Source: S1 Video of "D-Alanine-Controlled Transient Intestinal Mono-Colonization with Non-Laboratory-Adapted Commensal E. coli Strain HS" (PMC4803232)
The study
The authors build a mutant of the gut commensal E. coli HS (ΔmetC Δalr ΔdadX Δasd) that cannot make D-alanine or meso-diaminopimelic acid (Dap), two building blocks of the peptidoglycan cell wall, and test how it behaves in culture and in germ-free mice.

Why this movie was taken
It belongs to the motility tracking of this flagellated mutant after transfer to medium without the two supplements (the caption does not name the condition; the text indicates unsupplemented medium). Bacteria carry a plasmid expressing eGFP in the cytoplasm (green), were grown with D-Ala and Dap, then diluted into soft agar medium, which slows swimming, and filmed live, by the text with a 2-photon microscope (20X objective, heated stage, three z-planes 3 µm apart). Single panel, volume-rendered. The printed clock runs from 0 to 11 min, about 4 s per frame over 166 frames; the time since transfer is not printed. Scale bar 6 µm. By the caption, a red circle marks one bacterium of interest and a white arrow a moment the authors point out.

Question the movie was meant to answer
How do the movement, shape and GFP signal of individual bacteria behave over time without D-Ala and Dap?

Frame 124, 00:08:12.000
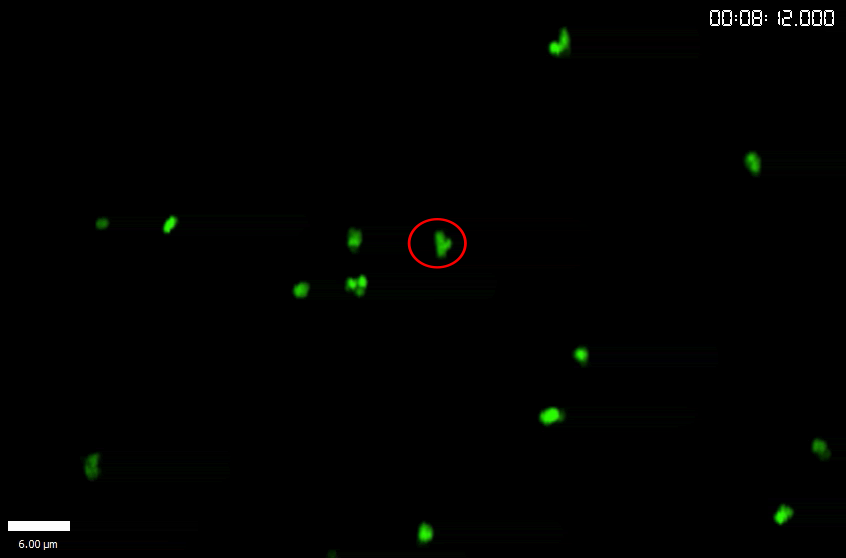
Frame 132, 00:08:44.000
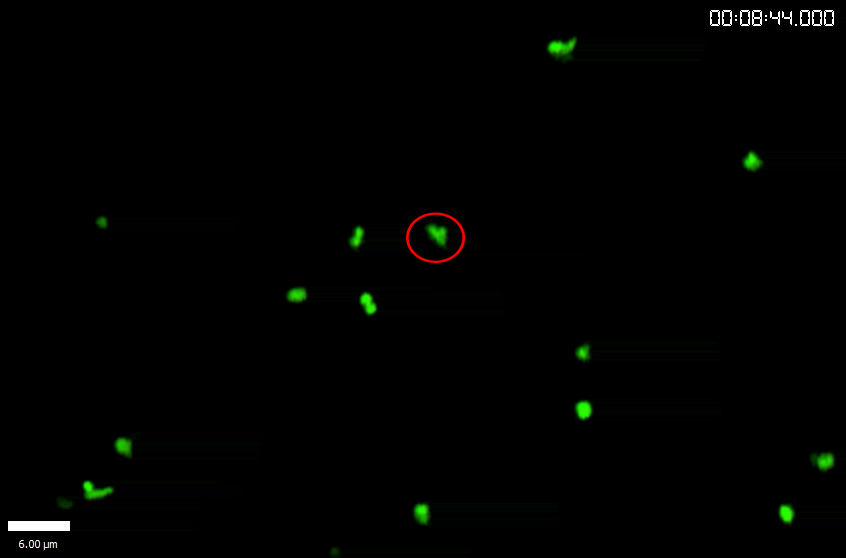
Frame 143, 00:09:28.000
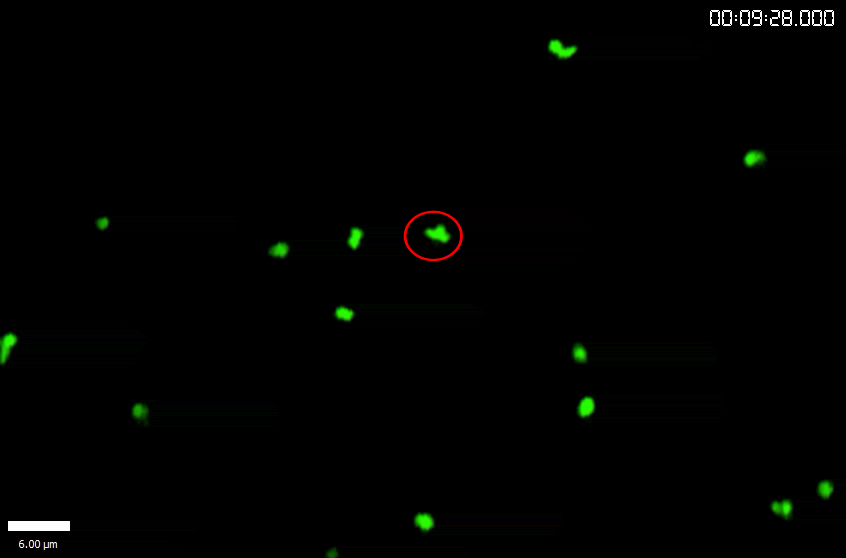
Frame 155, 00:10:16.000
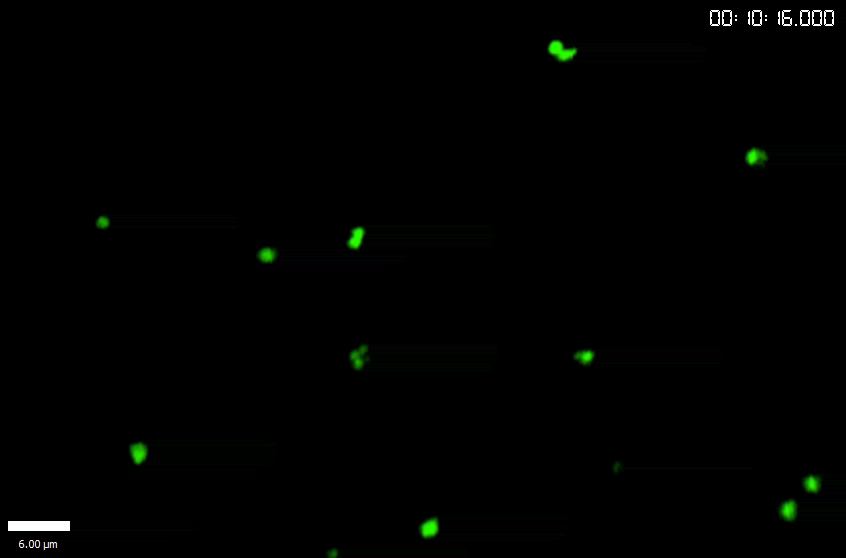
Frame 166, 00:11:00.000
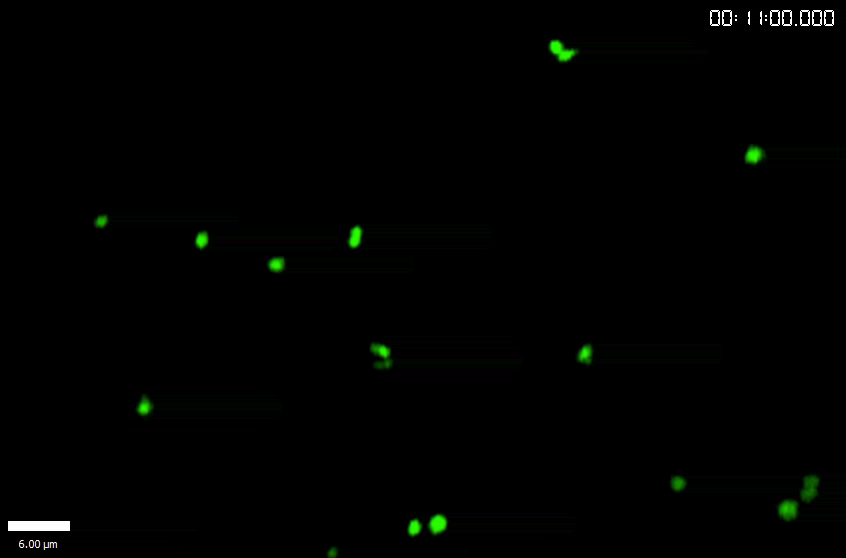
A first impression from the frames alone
The held cell vanishes within 4 s without first swelling or losing eGFP. Seen: it is bright and three-armed at 09:48 and absent from 09:52, while the trapped neighbour stays bright. No remnant, halo or nearby arrival is seen. Its eGFP had recovered before the loss. Established: membrane rupture releases soluble protein fast enough to empty a cell between frames; a trapped swimmer can also hop free. Inference: rupture of a starved wall and departure from the thin slab both fit. The bright compact cell that appears about 15 µm to the left of the neighbour at 11:00 is too late to identify. If it burst, this would be lysis without visible ballooning, unlike the slow bulging described under β-lactams.

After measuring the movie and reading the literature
Bulged, wall-starved bacterium vanishes within four seconds
One gut bacterium starved of cell-wall building blocks loses all its green signal between two frames four seconds apart; the paper already reports it as bursting after a bulge, although the movie alone cannot fully exclude that the cell moved out of view.

What could not be tested comes first. There is no supplemented control movie, no raw z-plane and no dye or wall channel, so this movie does not by itself show rupture. Its display sets background to zero, so a released cloud or an empty shell would be invisible.

What is seen is one event in one cell. The circled bacterium is bright at 09:48 and absent at 09:52; its signal goes from 57,565 units to zero in one frame, while five other held cells never fall below about 64% of their previous value in frames 111-166. It had not been fading, and no new body appears nearby. It had been nearly still for about 2.5 minutes.

How unusual is that? Among cells holding position, this is the only loss in 628 object-frames. Among all bright cells inside the field, however, 17 of 580 object-frames ended in a loss within one frame; 15 were movers, presumably leaving the thin slab. One more was a slow, compact, uncircled cell that was bright in frame 8 and gone in frame 9. These counts keep departure alive. I put rupture at about 80% and departure at about 18%, leaning on the held state and on the authors' evidence.

The claim that the cell did not swell first is not supported. A plain rod at frames 9-10 is Y-shaped at frame 23, where the authors put their arrow, and it stays three-armed while held. Numerical shape measures are weak: aspect ratio is noisy, and a surviving held cell has an even less compact outline. Side images at frames 11-12 may be double images of a moving rod, so I do not time bulge onset before the arrow. The outline did not measurably grow further in the last 2.5 minutes.

The paper then answers the question. Its text describes bulged cells that stop about 3 min before death and release GFP in under 4 seconds, citing this video. The caption marks the start of bulging and calls the end autolysis with an instant GFP drop. Figure 3D prints the cell at 14:48 and the empty frame at 14:52, and 3E its track to lysis. Figure 3A shows empty sacculi in other cells. S1-S3 Figs and S1 Table do not show this experiment.

The nearest outside work, E. coli under beta-lactams (PMC8372035), describes bulging, minutes of swelling and explosive lysis. The finding is a true observation with one misreading, already reported by the authors; nothing about the loss remains new.

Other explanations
1) Departure from the thin slab (hop or swim in z): about 18%. For: 15 of 17 abrupt losses of bright objects concern movers, so leaving view within 4 s is common here, and a slow cell vanished likewise at frames 8-9. Against: this cell had moved about 2 px per frame for some 38 frames, and no other held cell left (0 other losses in 628 held object-frames).
2) Display or editing artefact: about 1%. Frame differences are normal and neighbours continue.
3) Bleaching: under 1%. Signal was rising and neighbours kept theirs.
4) Lysis with no bulge: about 1%. The outline is Y-shaped and the authors arrow the onset of bulging, though shape metrics alone do not separate it from a surviving held cell.

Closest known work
PMC4803232 (source; passages and Fig 3 opened): the same cell and the same event, described, captioned and plotted. Nothing is left as new about the loss itself.
PMC8372035 (opened, passages): E. coli under cephalexin or ampicillin; bulging in seconds, swelling over minutes, explosive lysis, about 3 min bulge lifetime without osmotic shock. Same: bulge followed by abrupt lysis. Differs: drug rather than precursor starvation, and here one cell carried its bulge about 8 min (arrow 1:28 to loss 9:48).
The source's ref 18 was not found in the open collection and not opened.

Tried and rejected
Looked for a remnant or diffuse eGFP in frames 149-166: zero, but uninformative because background is clipped. Looked for a relocated cell: none near. Splice or duplicate check: none. Base rate of one-frame losses: found 17, mostly movers, which weakens uniqueness. Aspect ratio and solidity as bulge measures: rejected, too noisy and not distinctive. The side image at frames 11-12 as bulge onset: rejected, it can be a double image of a moving rod. Automatic linking broke many movers into short tracks (109 of 144 under 8 frames), so true hop rates were not estimated.

